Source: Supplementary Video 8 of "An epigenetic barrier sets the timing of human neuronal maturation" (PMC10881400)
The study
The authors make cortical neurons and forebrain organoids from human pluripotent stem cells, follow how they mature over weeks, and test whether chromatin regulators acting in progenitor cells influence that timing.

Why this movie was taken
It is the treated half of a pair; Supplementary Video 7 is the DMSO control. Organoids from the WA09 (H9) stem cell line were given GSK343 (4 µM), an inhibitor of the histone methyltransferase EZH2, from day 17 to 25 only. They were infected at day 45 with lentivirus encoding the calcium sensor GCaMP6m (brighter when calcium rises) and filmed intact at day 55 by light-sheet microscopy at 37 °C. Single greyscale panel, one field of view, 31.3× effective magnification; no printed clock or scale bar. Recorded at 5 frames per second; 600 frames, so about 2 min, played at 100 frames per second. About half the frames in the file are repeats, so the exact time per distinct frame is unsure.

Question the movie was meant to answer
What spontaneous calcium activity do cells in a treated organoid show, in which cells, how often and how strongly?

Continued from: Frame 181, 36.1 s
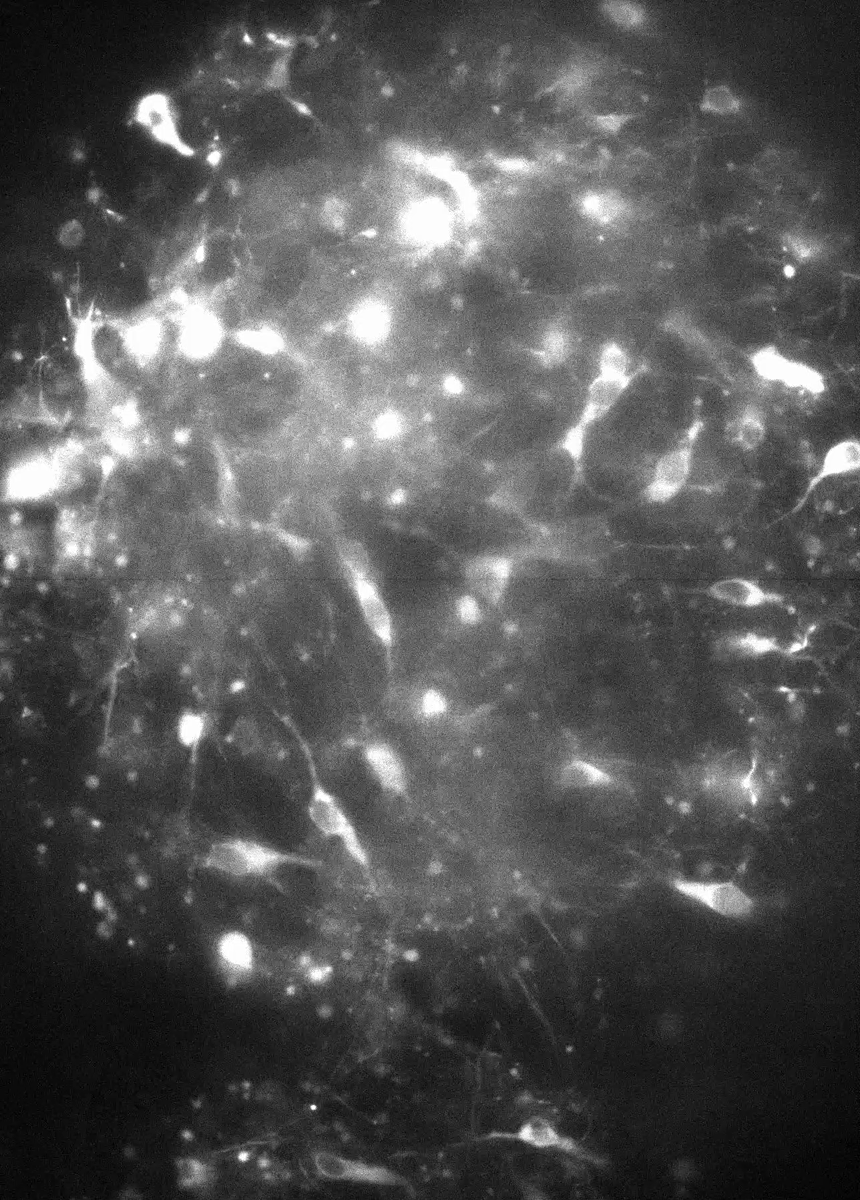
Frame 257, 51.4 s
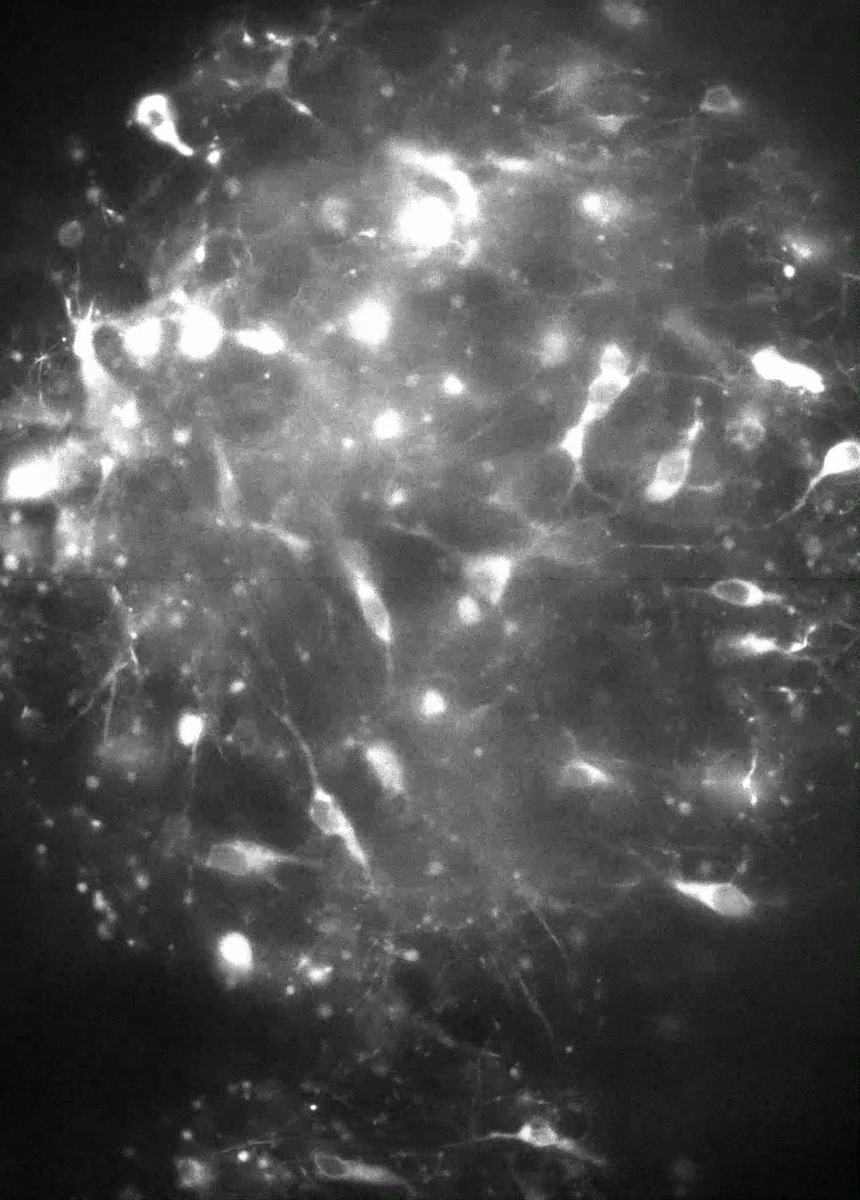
The lower bipolar neuron fires again after its long quiet spell, confirming that it is intermittent, not silenced. At about 38.8 s its soma, forked upper process and lower branches brighten together, 28 s after its previous burst, and by 43.7 s the fine branches have faded and the soma has dimmed, the same order of recovery as before. The upper left edge neuron fires at about 43 s and clears by 46.4 s, so its events now fall roughly 10–12 s apart, a loose rhythm of its own.

Other cells fire in quick series. The forked left-margin neurite and its blurred body have five events between 37 and 50.5 s, and the tall neuron on the right fires near 37, 38.5, 42 and 47.5 s, its calcium staying raised between events as spiking outpaces clearance. The lower-left spindle neuron continues about every 2–3 s.

Near 46 s a long, thin neurite lights up between the crowded left cluster and the bipolar neuron's upper process, and is nearly lost by 48.8 s. A fine neurite at the organoid's top, far from it, rises in the same step, probably as another branch of that neuron or by shared drive. The bipolar soma does not brighten with them. By 51.4 s the central triangular neuron is brighter. No network-wide burst appears.

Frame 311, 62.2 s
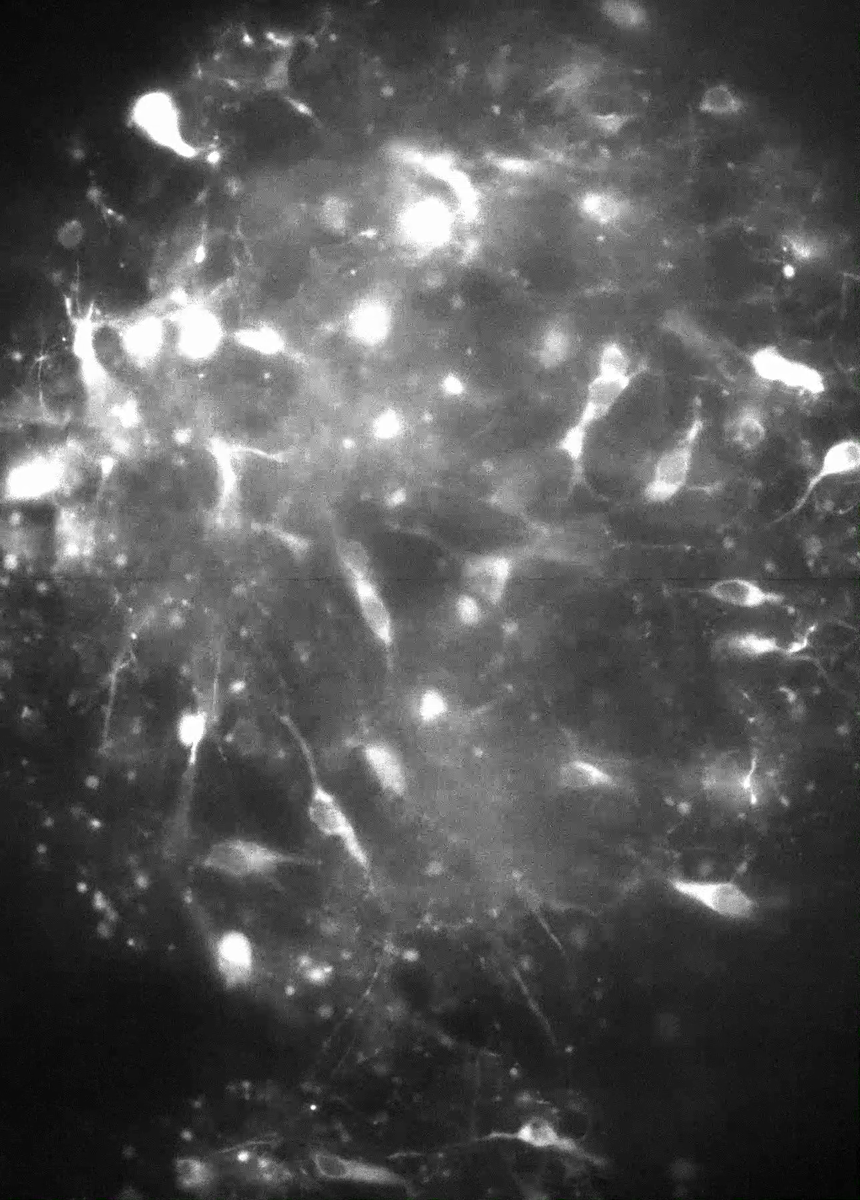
The lower bipolar neuron fires a full burst at about 53.3 s, 14.5 s after its last, lighting its soma, forked upper process and lower branches about as strongly as before. Within the next second the long thin neurite and its distant partner at the top fire, as do the tall and pear-shaped neurons on the right, a neuron at the lower right and the lower-left spindle neuron. Shared drive could explain this, but with so many independently active cells such a pile-up can also arise by chance, and most somata stay steady.

The bipolar neuron's upper branch runs beside the thin neurite and partly over it, so their glow merges here. In the burst near 39 s the thin stretch stayed mostly dim, and near 46 s it lit alone, so they are probably two fibres in one bundle.

A linked group also returns. At about 57.5 s the branched left cell and its side branch brighten with the fibres above and below the small round soma, the third joint rise after those near 3.2 and 9.6 s, and at about 61.7 s all rise again before calcium has cleared. Shared input, or processes of one neuron, now looks likelier than chance. The upper left edge neuron refires at about 60.5 s, nearly 18 s after its last event, so its rhythm is looser than described.

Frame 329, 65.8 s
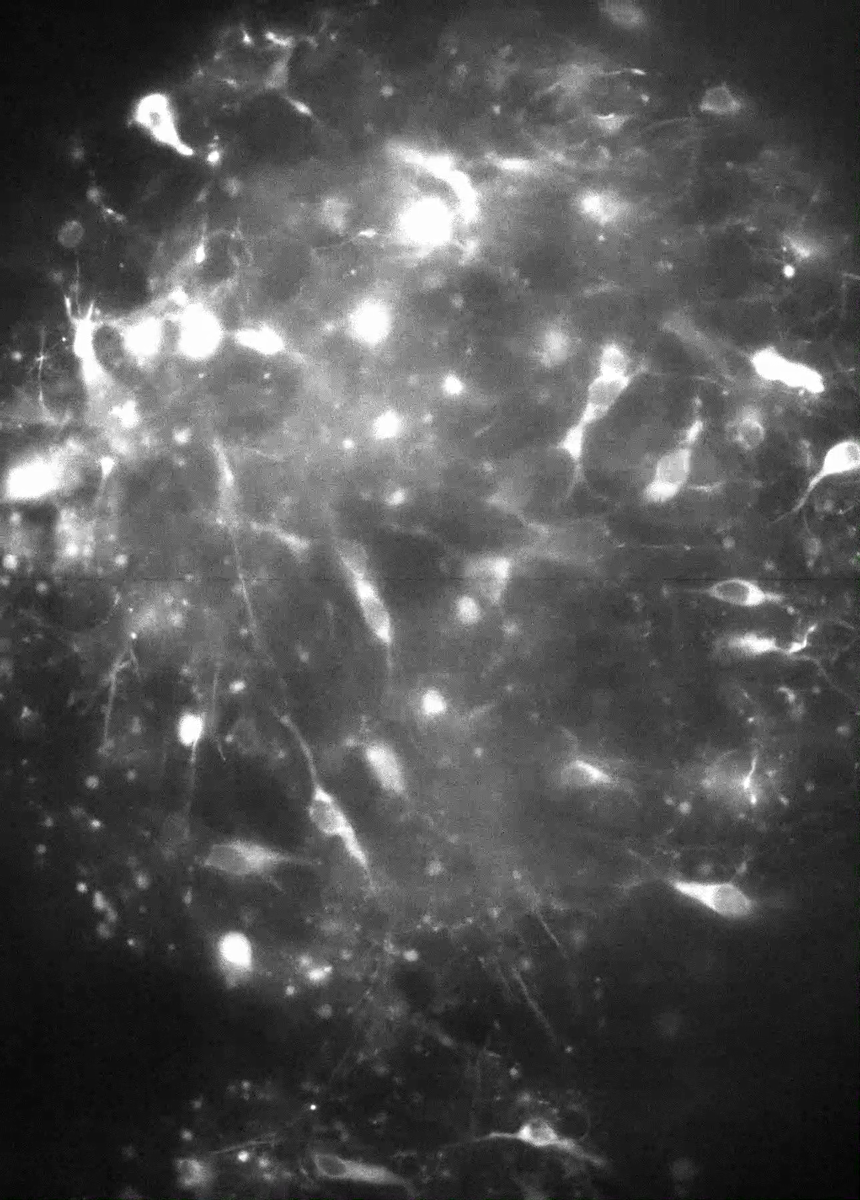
The long thin neurite fires again just as the branched left cell recovers. At about 63.7 s calcium rises along the whole stretch from that cell's lower end to a point beside the lower bipolar neuron's upper process, where the neurite blurs, probably leaving the light sheet. It is still visible at 65.8 s. This extent suits spikes spreading along an axon or dendrite. Its events near 46, 54 and 64 s are about 8 and 10 s apart. The bipolar neuron shows no matching rise, and the branched cell's events near 57.5 and 61.7 s left the neurite dark, so a third neuron is the likelier owner.

A fine process at the organoid's top brightens in the same step, as it did near 46 and 54 s. Three joint rises out of three, at sites far apart, suggest two branches of one neuron or two cells under common drive. This is not the pair of top neurites that fired near 5 and 15 s, which stay dark.

The branched cell, its side branch and the fibres by the small round soma fade together from about 62.5 s, again behaving as a linked group. The upper left edge neuron clears calcium and shows its nucleus by 65.8 s. Most somata stay steady.

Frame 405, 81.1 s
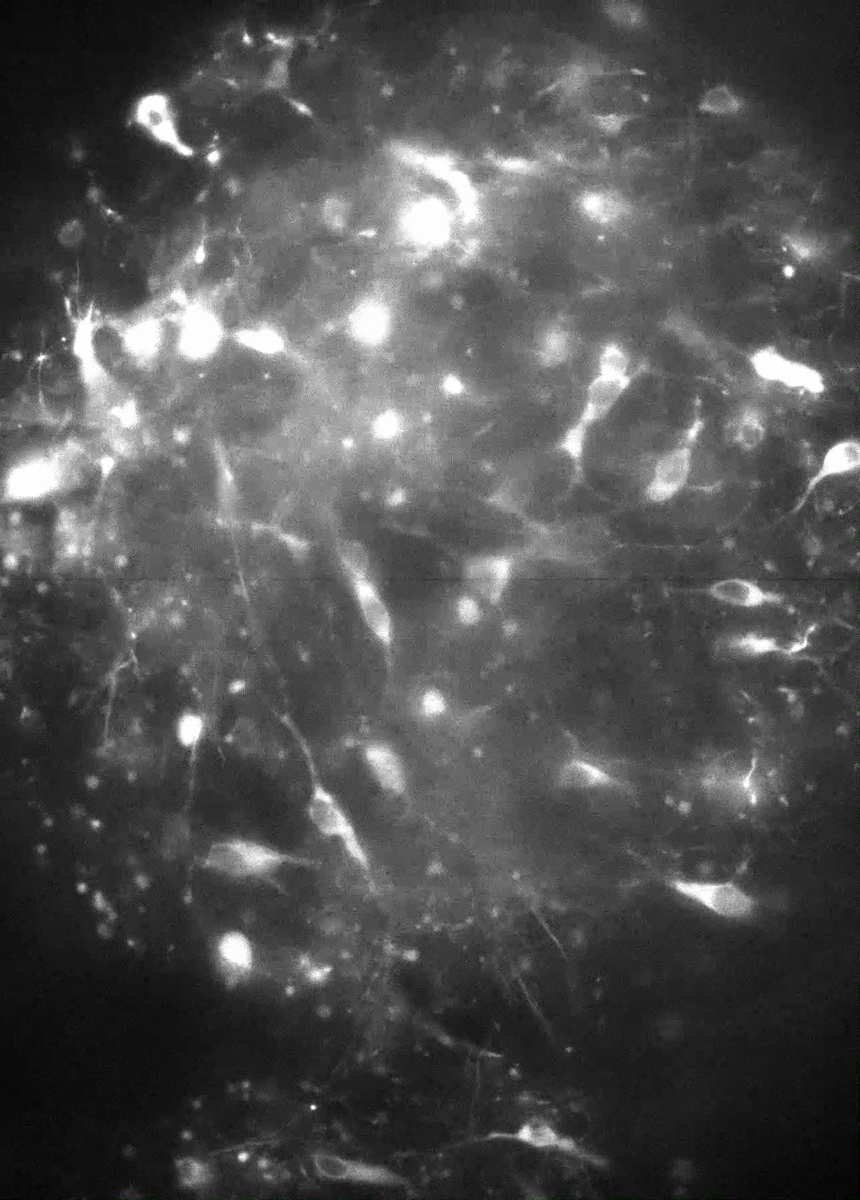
The linked group on the left and the long thin neurite both fire in this stretch. At about 70.9 s the branched cell, its side branch and the fibres above and below the small round soma rise together, their fifth joint event and about 9 s after the last. A tie between them, by shared input or because they are one cell, is now hard to doubt.

The thin neurite fires at about 72, 77 and 81 s, so its spacing shortens from 8 to 5 and then 4 s and no fixed period holds. Each time its distant partner at the top of the organoid brightens in the same step. Calcium falls within about 2 s after each event, as fits a thin process. The bipolar soma shows no matching rise, and the branched cell's event a second earlier did not light the neurite, which favours another parent cell.

A diffuse glow to the right of the bipolar neuron rises near 70 s and then subsides, as it has several times, probably from a cell just outside the light sheet. The pear-shaped neuron fires near 66 s, a lower-right neuron near 70 s, the beaded process near 74 s, and the left-margin neurite with its body near 70.5 and 79 s. The spindle neuron keeps firing about every 2–3 s. The upper left edge neuron keeps its nucleus visible, without a clear new event.

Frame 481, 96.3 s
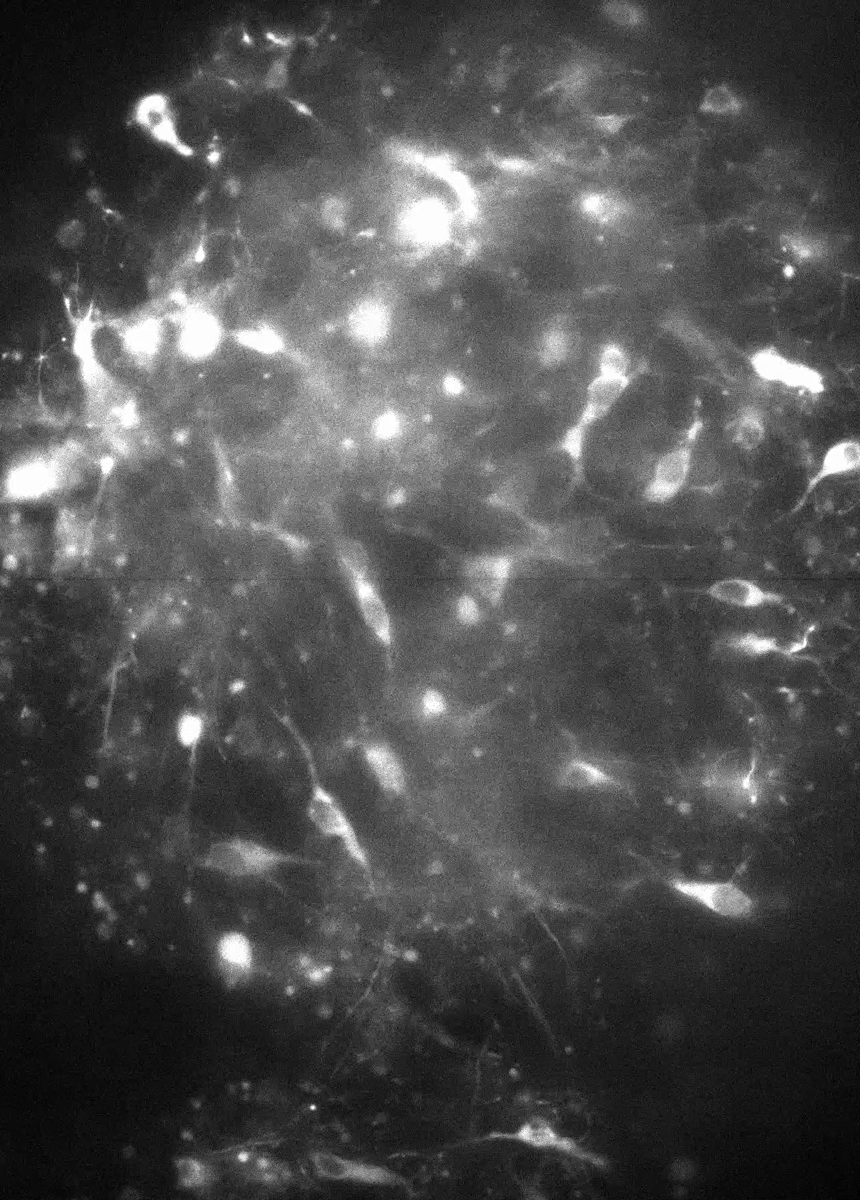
The linked group on the left fires again after 15 s of quiet. At about 85.9 s GCaMP6m signal jumps in the branched cell and its side branch, together with the processes above and below the small round soma. This is their sixth joint rise with none apart, so common input, a connection or shared ownership of these processes is convincing, although the sampling cannot show which leads. The side branch is nearly empty by 88.7 s and the cell body is close to baseline by 91.3 s, again the order expected if thin processes clear calcium faster.

The upper left edge neuron fires at about 85.1 s, hiding its nucleus, about 25 s after its last event, so its earlier spacing of 10–12 s has broken down. The long thin neurite and its partner at the organoid's top fire at about 85.3 s. That nearly coincides with the branched cell, but the neurite stayed dark during that cell's events near 57.5, 61.7 and 71 s, so chance is the simpler reading. The pear-shaped neuron fires near 82 and 86.5 s, and the left-margin neurite near 90 s. The lower bipolar neuron stays quiet, now 43 s after its burst near 53 s. Most other somata stay steady, so activity remains local.

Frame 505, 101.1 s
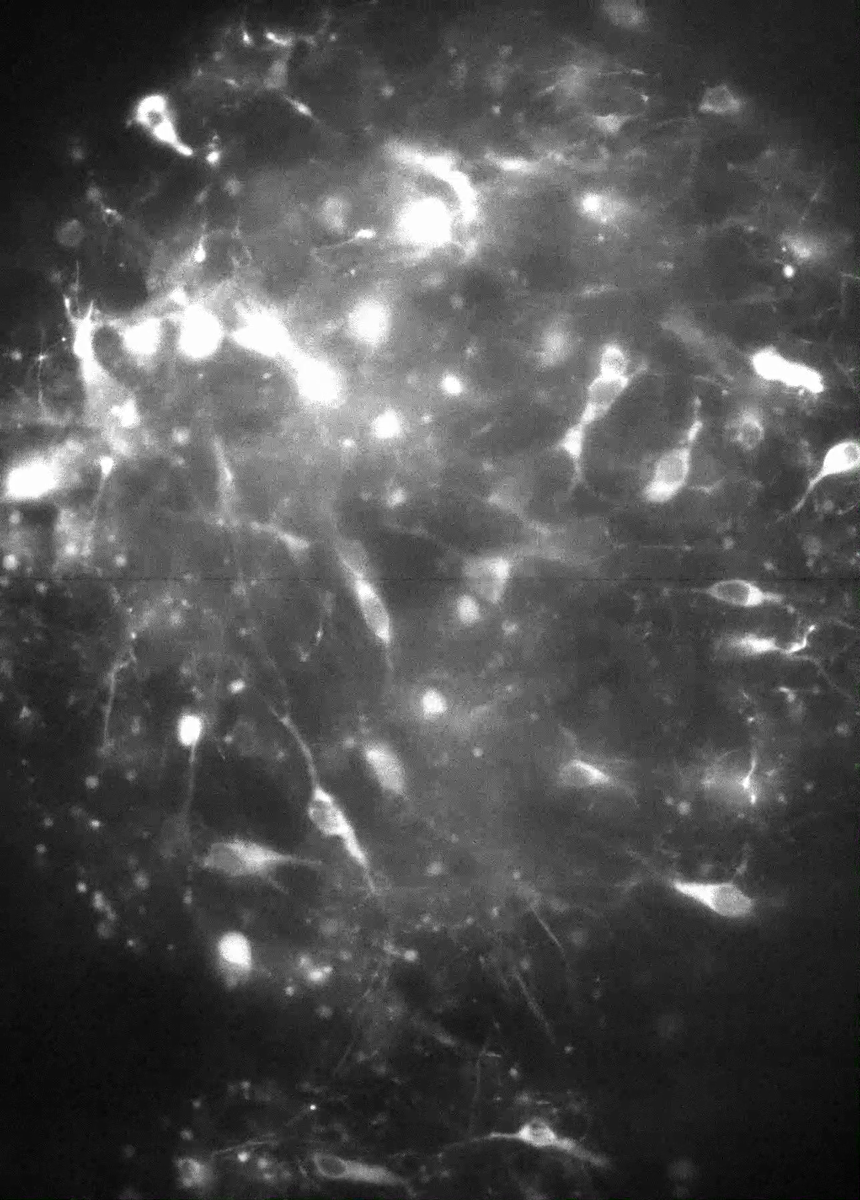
A neuron that was almost invisible at rest fires the strongest new event noted so far. Between 99.3 and 100.2 s, a soma and its thick process beside the crowded left cluster jump to saturation together, and both stay bright at 101.1 s. GCaMP6m is dim at resting calcium, so a quiet cell can go unseen until a strong burst, probably of many spikes, loads it with calcium. The sparse activity counted so far may therefore miss silent labelled cells. Saturation hides the peak and whether the adjoining bright body is the same cell.

The long thin neurite fires separately at about 98.5 s, together with its partner at the organoid's top, 13 s after their last event, and fades by 101.1 s. The branched left cell stays steady. The lower bipolar neuron breaks a 45 s silence in the same step with a small transient, about a quarter to a third the size of its earlier bursts, that spreads through its soma, upper process and lower branches; fewer spikes would explain this. The two also coincided near 54 s, but most thin-neurite events come without the bipolar cell, so occasional shared input or chance fits better than ownership. The spindle-shaped neuron at the lower left fires near 100 s, while most other somata stay steady.

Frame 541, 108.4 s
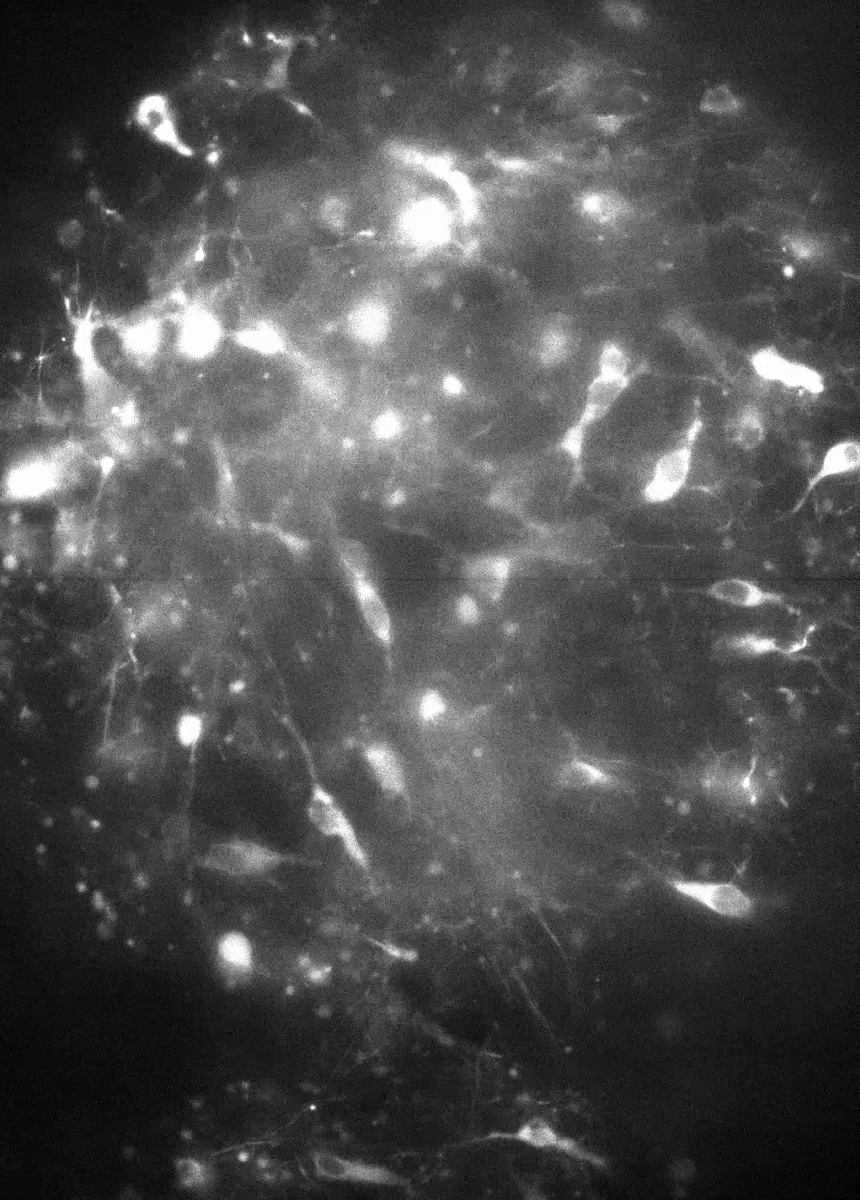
The neuron that fired so strongly near 100 s is now clearing its calcium. Its soma stays saturated until about 104.6 s, then fades, and at 108.4 s still holds nearly half of its visible rise. The apparent plateau may be continued spiking or only saturation hiding an earlier decline. The adjoining body toward the left cluster stays bright, so it is probably a separate cell, although a sensor-rich compartment of the same one is possible.

The long thin neurite and its partner at the organoid's top fire again at about 105.4 s, 7 s after their last event, and are nearly dark by 108.4 s. Neither the branched left cell nor the bipolar soma rises with them, which again points to another parent. Several other cells fire on their own: the pear-shaped neuron on the right near 101 and 108 s, a lower-right neuron near 103.6 s, a small neuron by the organoid's upper left edge near 105.6 s, and the forked left-margin neurite with its body near 101.4 and 107.2 s. A short process below the bipolar neuron flares near 108.2 s, having been quiet all along. The lower-left spindle neuron fires twice more near 103.4 and 105 s. Most somata stay steady.

